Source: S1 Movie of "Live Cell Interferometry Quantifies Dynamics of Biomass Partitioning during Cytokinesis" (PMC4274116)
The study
The authors use live cell interferometry, which measures the phase shift of light passing through a cell to obtain its dry mass, to follow how biomass is shared between daughter cells during and after division in cultured mouse and human cell lines, with and without drugs that disrupt the cytoskeleton.

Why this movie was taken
It is one of four example movies of single dividing mouse L-cells (adherent fibroblasts). No drug is mentioned for this cell; it is probably untreated. There is no fluorescent label: colour shows the interferometry signal, apparently from dark blue (background) to white (most mass per area); the movie has no colour key. Red lines are cell outlines drawn by automatic watershed segmentation, not a stain. Single panel, with the tracked cell or pair centred and neighbours at the edges. Cells sit on silicon at 37°C, 20x objective, imaged about every 3 min; the printed clock runs from -203 to 209 min relative to a reference point set by the authors. Scale bar 20 µm.

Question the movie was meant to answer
How do the cell's shape and signal change over time, and how is mass distributed between its daughters?

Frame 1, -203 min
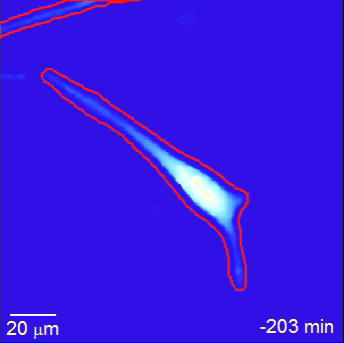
This is a mouse L-cell, an adherent fibroblast, still in interphase and spread on the silicon. Integrin adhesions and actin normally anchor such a cell, while microtubules support its long processes. Its proteins, nucleic acids and lipids slow the light passing through it, so the signal reports dry mass per area, combining thickness with concentration. A cell can therefore brighten by rounding up without gaining mass.

In mitosis, fibroblasts generally loosen their adhesions and round up. The spindle then separates the chromosomes, and an actomyosin ring divides the cytoplasm between the daughters. The experiment asks how evenly that division shares the mass, and how the daughters change afterwards.

For now the cell is strongly polarised. A thin process runs about 60 µm from one end of the body and a shorter one, about 30 µm, from the other, with a small side protrusion near the shorter one's base. Most mass per area lies in the spindle-shaped body, which probably holds the nucleus. Two peaks about 7 µm apart there are probably nucleoli, dense in RNA and protein, though local thickness could contribute. If so, the nucleus is intact, because nucleoli normally disassemble as mitosis begins. Nothing yet shows rounding or a furrow.

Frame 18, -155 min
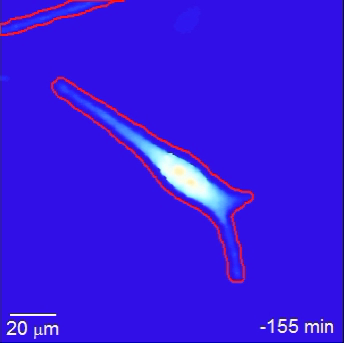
The cell is still an interphase fibroblast, slowly reorganising its shape rather than rounding for mitosis. Its nucleus-bearing body moves about 9 µm toward the long process over 48 min, while that process's tip draws back roughly 6 µm and the short process's tip about 3 µm. A stationary faint patch nearby argues against stage drift. The region behind the body, near the short process, thins as mass moves with the body.

Actomyosin contraction with partial adhesion release probably pulls the tips inward, and microtubule motors or actin linked to the nucleus may help shift it; neither is visible. Whether this is ordinary migration or an early step toward division cannot yet be told.

The two mass peaks travel with the body and keep their roughly 7 µm spacing, strengthening the case for nucleoli in an intact nucleus.

Late in the interval, the blunt side protrusion extends into a point, probably through local actin assembly, so the cell is still probing its surface.

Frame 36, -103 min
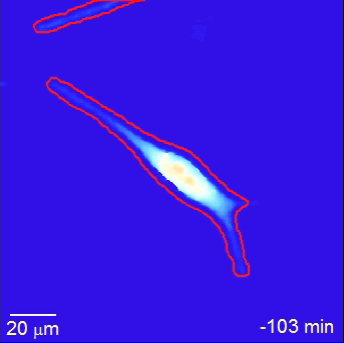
The cell remains in interphase and gathers mass into its body while its long process reverses direction. The distance from that process's tip to the nearer mass peak shrinks from about 66 to 57 µm by -120 min, then recovers to about 67 µm by -103 min. Such reversals suggest a shifting balance between actomyosin pulling and renewed actin assembly and adhesion at the tip, though neither is visible. The short process keeps its length.

The long process regains its reach but not its mass: its inner half is thinner than before, while the body and both peaks have risen in mass per area. The body gains roughly twice as much summed signal as the whole cell does, so cytoplasm has moved into it from the processes. The rest is probably growth: the cell's total rises about 4 to 5% in these 52 min, a steady climb that began at the start of the movie and suits a biosynthetically active cell. The persistent paired peaks still favour intact nucleoli, and the body remains spindle-shaped.

The side protrusion's outline lengthens and shortens repeatedly, but faint material sometimes remains beyond it. Some of the extension I described earlier may therefore reflect segmentation of a very thin tip rather than actin-driven growth.

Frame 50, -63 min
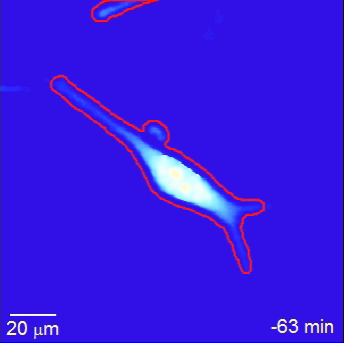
The fibroblast is still in interphase, and its body goes from thickening to flattening. The thickening continues until about -91 min. From then the nuclear region broadens slowly across the cell's long axis, from about 12 to 13 µm, while its mass per area falls, including at both peaks. The body's summed signal stays nearly constant and the whole cell's still creeps up, so the same material is being spread over more area rather than lost; stronger adhesion or relaxed cortical tension could drive it. The paired peaks keep their roughly 7 µm spacing but tilt about 10°, so the nucleus has probably turned slightly and remains intact.

The long process keeps its reach, while the side protrusion's outline advances about 7 µm, mostly by -89 min, and then largely holds. Its interior now carries more signal, so this extension is more than segmentation, probably actin assembly stabilised by adhesion.

The small lump beside the long process's base is debris rather than a bleb: a similar free object lies far from the cell at -69 min and drifts toward it by -66 min. The outline now encloses it, which slightly inflates measured mass.

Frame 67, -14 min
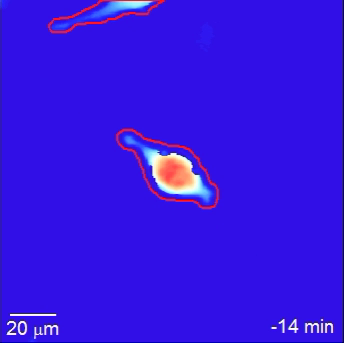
The fibroblast is now rounding up, almost certainly entering mitosis. Until -23 min the change is slow: the nuclear region widens a little more, and the short process thins until the outline drops it at -31 min. A faint strand stays in place and is outlined again at -20 min, so the process drains before it detaches, between -20 and -17 min. The long process keeps its reach. Then, within 9 min, its detectable tip goes from about 70 to 30 µm from the body's centre, the short end becomes a stub, and the body compacts with a sharp rise in mass per area. The cell's summed signal barely changes while its area falls by more than a third, so existing material is being gathered into a taller shape.

In other mitotic cells, Cdk1-driven adhesion loss, cortical actomyosin tension and osmotic pressure power rounding. The paired peaks blur into a broad plateau by -23 min, consistent with nucleolar disassembly in prophase. No furrow is visible.

The sharp notches at the body's edge are probably phase-unwrapping errors; the summed signal dips about 6% as they appear, too abruptly to be real loss. The lump has drifted past the cell by -57 min, which confirms debris.

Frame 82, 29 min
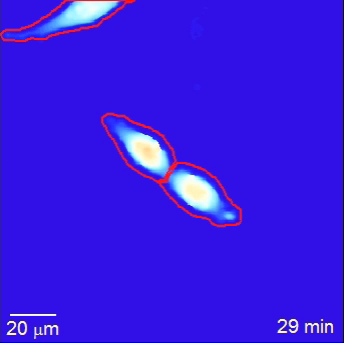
The fibroblast completes rounding, divides in two, and its daughters begin respreading. By 0 min its remaining processes are gone and it is a disc about 20 µm across with its highest mass per area yet. From -11 to -3 min a dense band about 10 by 4 µm lies nearly at right angles to the future division axis, probably the metaphase plate. At 0 min it is replaced by two dense patches about 6 µm apart along that axis, as expected for chromosomes separating in anaphase. Without a DNA label both readings are inferences.

By 3 min two daughter bodies lie side by side, so visible furrowing took no more than about 3 min, presumably driven by an actomyosin ring. They align with the mother's long axis; in other cells, retraction fibres left during rounding orient the spindle this way (PMC7614879).

The daughters' centres then move from about 12 to 28 µm apart by 29 min. One daughter points outward by 9 min, the other by 17 min, and each flattens and extends an outward process, so falling mass per area means spreading, not loss. Each holds about half the summed signal, within a few percent, though edge phase errors limit accuracy so soon after rounding. They still abut, perhaps through a midbody bridge; the line between them is segmentation.

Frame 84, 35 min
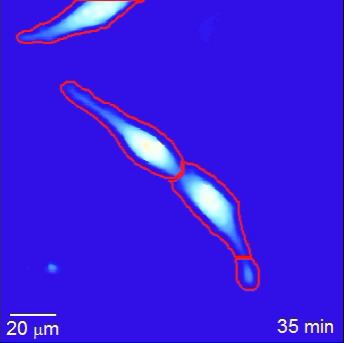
The two daughters are respreading quickly, pulling away from each other as each regrows a process outward. From their centres, the tips reach from about 23 to 45 µm in one daughter and 23 to 42 µm in the other within 6 min, over 3 µm/min. The processes run back along the tracks of the mother's long and short processes, and about four-fifths of the daughters' area lies inside the outline she held before rounding. In other adherent cells, daughters respread along retraction fibres to reoccupy the mother's footprint (PMC7614879), so cytoplasm is probably refilling such fibres rather than crawling over fresh surface. The fibres are not visible here.

The centres move from about 28 to 37 µm apart, and both bodies lengthen and drop in mass per area, as expected when material flattens and flows into the processes. The daughters taper toward their contact and still touch, so a bridge may persist; abscission cannot be judged.

One process ends in a denser swelling that segmentation cuts off. It is probably still part of that daughter, and excluding it would understate her mass by about 4%.

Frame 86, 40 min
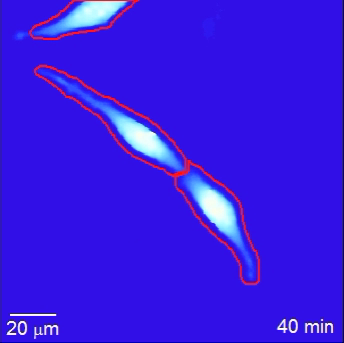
The daughters keep pulling apart, but their respreading is no longer symmetrical. One still lengthens its outward process, from about 46 to 56 µm between body centre and tip. At roughly 2 µm/min this is slower than before, whether it is refilling a retraction fibre or assembling new actin. As its body narrows, its highest mass per area drops, consistent with cytoplasm flowing outward.

The other daughter's centre-to-tip distance falls from about 42 to 36 µm, mostly because her body advances while the tip draws back only slightly. The tip probably stays anchored while actomyosin pulls the body toward it. The denser swelling joins her process and fades, probably as its material spreads along it, which supports my view that it belonged to her; the outline now includes it.

The centres separate from about 36 to 45 µm, and both inner ends thin. Opposed traction probably stretches their junction, but the outlines still abut, so abscission remains undecided.

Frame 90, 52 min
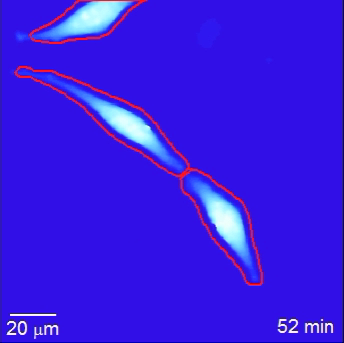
The daughters keep moving apart by carrying their bodies outward, while their inner ends stay almost where the mother divided. Their centres separate from about 45 to 60 µm, and each stretches a longer, thinner trailing end back to the contact. This suggests traction at the outer tips pulling against a persistent tether, either a midbody bridge or local adhesions. In 3T3 fibroblasts, separating daughters do pull on the substrate, with forces that rise as they part (PMC9730121); this movie cannot separate the two tethers, and abscission remains undecided.

The longer daughter's tip and body both advance roughly 9 to 10 µm, keeping her reach near 56 µm. Her tip moves mostly by 43 min, stalls, then the outline gains about 3 µm as a faint, thin extension that could partly reflect segmentation. The other daughter's tip barely moves as her body closes from about 36 to 30 µm of it and her process widens at its base, supporting an anchored tip.

Peak mass per area falls in both bodies while each daughter's summed signal holds steady, so cytoplasm is spreading along elongating cells rather than being lost. The two sums stay within about 2% of each other for most of the interval, an essentially even division.

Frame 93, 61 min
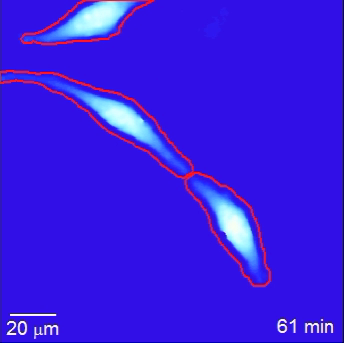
The daughters keep separating but more slowly, from about 60 to 68 µm between centres, and the longer daughter does most of the moving. Her body travels roughly 5 to 6 µm away from the contact, drawing her trailing end thinner, so traction still seems to pull against a tether. The outlines abut, leaving abscission unresolved.

Ahead of her, a thin strand reaches the edge of view by 55 min, partly missed by the outline, and then gains mass. The faint extension I suspected was segmentation was therefore probably real, with cytoplasm filling it from behind, although a contacting neighbour's process is possible. Her true reach, now at least 57 µm, can no longer be read.

The other daughter keeps her tip about 28 µm ahead of her body. She briefly pushes out a small bulge beside her inner end, clear at 55 min and almost reabsorbed by 61 min, probably an actin ruffle or bleb that failed to adhere. Her peak mass per area rises slightly, so her flattening has paused; gathering explains this more easily than growth.

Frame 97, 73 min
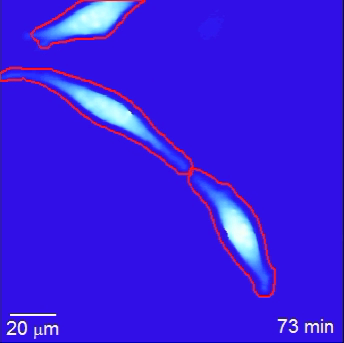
The daughters keep crawling apart at about the same pace, and both now have advancing bodies. Their centres separate from about 68 to 78 µm. The longer daughter contributes more, her body moving roughly 7 µm, fastest around 64 to 67 min, and her trailing end stretches further and thins. Their inner ends stay within about 2 µm of where they met, consistent with continued tethering by a midbody bridge or local adhesions. The outlines still abut, so abscission remains undecided.

The shorter daughter's tip, long nearly still, holds until 67 min and then advances about 5 µm by 73 min while her body moves about 3 µm. She has probably resumed actin-driven protrusion there, ending the purely anchored-tip phase.

The longer daughter's front process becomes uneven: a small side bulge comes and goes, and its detectable end briefly falls short of the edge of view at 67 min. Cytoplasm is probably shifting along a very thin strand, though segmentation may exaggerate the brief shortening.

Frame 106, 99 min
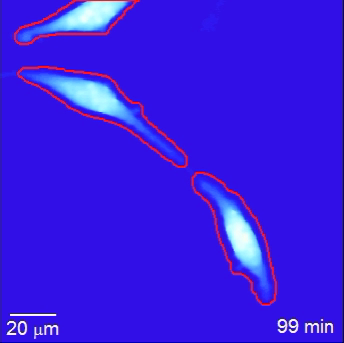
The daughters' connection has thinned to a barely detectable strand. Their outlines touch until 96 min, then part by about 5 µm at 99 min, with faint material still crossing the gap. Cytoplasm has probably drained from an intercellular bridge, although a retraction fibre could look the same. ESCRT-III completes the cut in many animal cells, but many fibroblast bridges lack it and may instead be ruptured as the daughters migrate apart (PMC9730121); this movie cannot show whether or how abscission has occurred. The two inner ends draw back by a similar 2 µm or so, consistent with a tether yielding, though a thinning strand falling below the segmentation threshold would also part the outlines.

Separation slows, with centres moving from about 78 to 90 µm apart, mostly through the longer daughter. Her body broadens from about 84 min onward as her trailing end thins, suggesting that cytoplasm moves forward and spreads sideways. Her front outline jumps back and forth along a persistent faint strand, so its shortening is not clear retraction. The shorter daughter's tip draws back slightly until 84 min, then advances about 5 µm, so its protrusion is intermittent.

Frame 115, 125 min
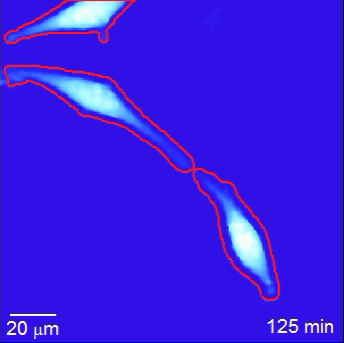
The daughters have almost stopped separating, their centres staying about 90 to 91 µm apart, and each now reworks its shape in place. Their inner outlines stay parted until 113 min, when the gap is about 7 µm and nothing is detectable in it. Then the longer daughter's tail end runs forward about 6 µm in 3 min and swells, meeting her sister's nearly still end by 116 min; the swelling flattens by 125 min as the outlines meet intermittently. So fast an advance along the old line of contact suggests cytoplasm flowing back into a strand too thin to detect, though actin-driven protrusion remains possible. This weakens my reading of the 99 min gap as a yielding tether and shows that an empty-looking gap does not prove a cut. Touching does not prove a reopened bridge either, so abscission remains undecided.

The longer daughter's front process also gains mass and its outline advances about 5 µm by 125 min. Denser material appeared ahead of it at the edge of view from 113 min, so a neighbour's process may contribute.

The shorter daughter loses her side protrusion and her outer tip withdraws slightly and wavers. Her body's mass per area fluctuates by a few percent without a clear trend. A knob beside her outer end at 122 min is gone by 125 min and is probably passing debris.

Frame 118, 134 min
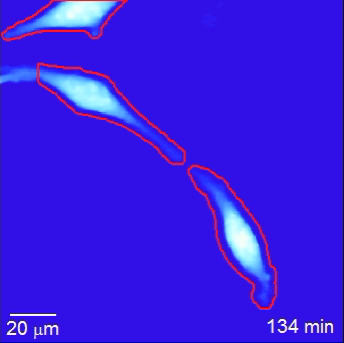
The daughters hold about 91 to 92 µm apart, while the shorter one probes outward again and the thin connection between them fades. Their inner outlines separate by 128 min and stay apart by about 1 to 3 µm through 134 min, with less and less signal in the gap; small whole-field shifts prevent saying which end moved. This makes the renewed contact I described short-lived. A tether may be releasing, but an intact bridge too thin to detect would look the same, so abscission is still undecided.

The shorter daughter's tip sits about 27 µm ahead of her body until 131 min, then reaches about 32 µm by 134 min, ending in a faint, kinked lobe. This burst probably reflects actin assembly at an exploratory front, while the mass per area of her body hardly changes.

The longer daughter's front process now joins a denser strand running out of view. Cytoplasm may have flowed into it, or it may overlap a neighbour's process. Segmentation cuts it off at her body, so if the strand is hers, her measured mass is too low.

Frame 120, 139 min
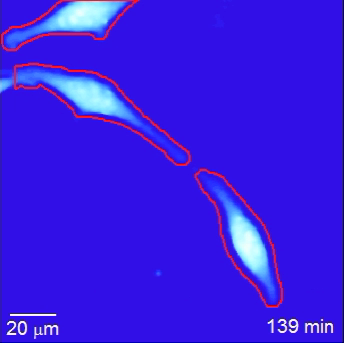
The shorter daughter turns her brief outward burst into forward movement, while the daughters' inner ends part further. Her kinked lobe loses its sideways bend by 136 min and becomes a smooth taper by 139 min. Her tip gains almost no ground as her body closes from about 32 to 28 µm behind it. The lobe probably found enough adhesion to pull against, with actomyosin bringing the body up. Her body's mass per area eases slightly, as expected if she spreads a little while moving.

The gap between inner outlines widens from about 3 to 5 µm, mainly because her body and trailing end shift outward together, taking the centres from about 92 to 94 µm apart. This favours a tether yielding on her side, but a trace of faint material in the gap leaves abscission undecided.

The longer daughter's outline now takes in about 12 µm of her front strand. That strand was already there, so any measured mass gain would be reassignment, not growth. The denser material beyond the cut probably belongs to a neighbour.

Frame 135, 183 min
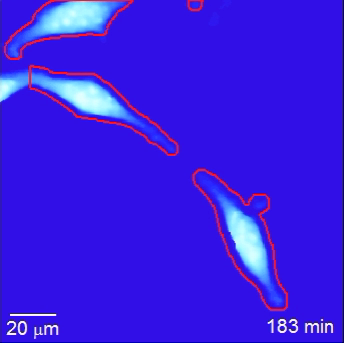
The daughters hold their ground while their inner ends approach once more and then part further. Their bodies stay roughly 92 to 95 µm apart. The gap between inner outlines grows from about 5 to 8 µm by 154 min, narrows to about 4 µm by 163 min as the shorter daughter's inner end extends, then widens to about 11 µm, mostly after 174 min. In that last phase the longer daughter's trailing end withdraws, by about 5 µm over the whole interval, while her sister's ends up nearly where it began. Actomyosin probably pulls the tail in as its hold weakens. Faint material marks the gap on and off until about 168 min and is not detected afterwards, making a lasting connection less likely without dating abscission.

Several small mass peaks mottle the bodies of both daughters. They could be re-formed nucleoli in interphase nuclei, but vesicles or uneven thickness would look similar.

By 183 min the shorter daughter has a new, faint side lobe, possibly a bleb or actin protrusion, though adjoining debris is possible.

A dense neighbour moves further into view at the longer daughter's front, strengthening the neighbour explanation. The segmentation cut shifts about 7 µm toward her body, so any measured mass loss could be reassignment.

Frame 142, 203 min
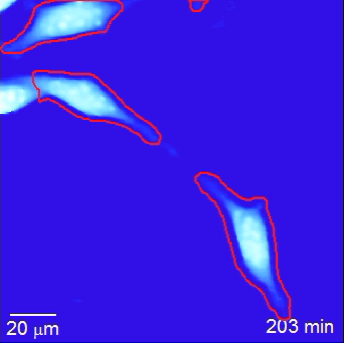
The longer daughter's tail drains before it detaches. Its outline holds until 197 min, pinches at 200 min, then drops about 8 µm by 203 min, yet a faint fragment remains where the tip was. The end is probably still stuck down while cytoplasm moves forward. The wider outline gap is therefore mostly a thinning tail rather than true retraction, and the excluded fragment slightly lowers her measured mass.

Her body shifts a few micrometres forward and its front thickens as the dense neighbour closes in. They now abut, so the segmentation cut decides how mass is assigned between them.

The shorter daughter reclaims her side lobe. It is linked to her body by a denser strand at 188 min and becomes a broad, pointed corner by 203 min. This favours her own protrusion over the debris I considered, probably an actin-based one that adhered, since her body end widens toward it. Her outer tip wavers but gains about 4 µm, so she pulls on more than one front.

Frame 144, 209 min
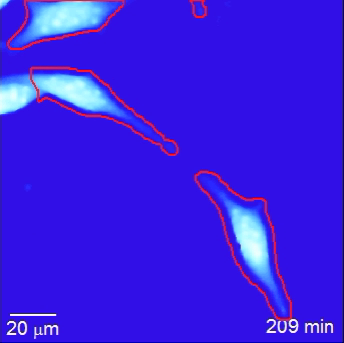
The longer daughter still holds on through her tail, which is stretched rather than released. The faint fragment stays in place and forms a thin strand with her tail at 206 min; by 209 min the outline includes it as a small bead beyond a narrow neck. Her body shifts about 2 to 3 µm toward the neighbour while the tip stays put. The tip is probably still adherent, with a little cytoplasm trapped or returning there; the regained mass is reassignment, not growth. The gap between the sisters' outlines is again about 12 µm, with no detectable bridge, although the time of abscission remains unknown.

The shorter daughter barely moves. Her side corner drops out at 206 min and returns, so its adhesion is less certain than I suggested. Her body becomes slightly denser per area, probably by gathering, though the notch at its edge suggests a phase error.

The movie ends with two polarised daughters. The shorter one's summed signal is about 12% higher than at 45 min, a slow climb that is probably growth. Contact with the neighbour and the shifting cut mean her sister's mass, and so the final split, can no longer be read.

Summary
An adherent fibroblast trades spread shape for compact shape to divide, then its daughters reverse the change. From -203 to about -23 min this L-cell stayed polarised, slowly shifting mass between body and processes while its summed signal grew by about 14%, near 5% per hour. Paired peaks, probably nucleoli, suggest an intact nucleus until they blurred by -23 min. It then rounded quickly: by -14 min most of its length was gone and mass per area had risen sharply. In other cells, adhesion loss, actomyosin tension and osmotic pressure drive this. A dense band, probably the metaphase plate, was visible from -11 to -3 min and gave way to two patches at 0 min. By 3 min two daughter bodies lay side by side, presumably cut by an actomyosin ring.

From 9 to 17 min onward the daughters flattened and extended processes outward, probably through actin, adhesion and refilled retraction fibres. Their centres reached 68 µm apart by 61 min and about 90 µm by 99 min, then largely held. Their inner ends stayed near the division site, with trailing ends thinning. Outlines touched until 96 min and again, on and off, from 116 to 125 min, then stayed apart. Abscission was never seen.

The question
The movie shows the shape and signal cycle clearly: spread with moderate mass per area (-203 min), compact with high mass per area (-14 min), then two elongated daughters with low mass per area again (61 to 209 min). The fast rises and falls reflect gathering and spreading of existing material, since the summed signal changes by only a few percent through them.

It also indicates an even split. Taking the colour scale as evenly spaced in mass, the longer daughter holds about 50.4% of the pair's summed signal from about 37 to 112 min, varying by less than 1%. The same reading of a companion movie described as asymmetric gives about 45:55, so an uneven division should have shown. The earliest minutes are less certain because of phase errors, and after about 134 min strands cut by segmentation and the abutting neighbour make the longer daughter unreadable. The shorter daughter keeps growing, by about 4% per hour.

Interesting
The daughters separate along the mother's long axis, and their processes regrow at over 3 µm/min inside her old outline: at 35 min about four-fifths of their area lies within it. In other cells, retraction fibres orient division and guide respreading into the mother's footprint (PMC7614879). The alignment and overlap are clear in this one cell; the fibres are not visible, so the cause is a guess. Membrane labelling, or laser-cutting the fibres before anaphase, would test it.

The inner ends remain near the division site for about three hours, and the longer daughter's tail tip still holds at 209 min. At 113 min the gap looked empty, yet her tail refilled it within 3 min, so the bridge or a fibre may persist below detection. Local adhesions may also outlast any midbody bridge, and in fibroblasts the bridge may be torn by migration rather than cut by ESCRT-III (PMC9730121). I am confident of the persistence, not of the mechanism. Labelling paxillin, tubulin and ESCRT-III, with photobleaching to test cytoplasmic exchange, would separate these.

The mother has two mass peaks, whereas both daughters later show several smaller ones. Nucleoli may re-form as many bodies that later fuse. My confidence is low, because vesicles or thickness variation could look similar. Tagged fibrillarin or nucleophosmin, imaged for longer, would decide.

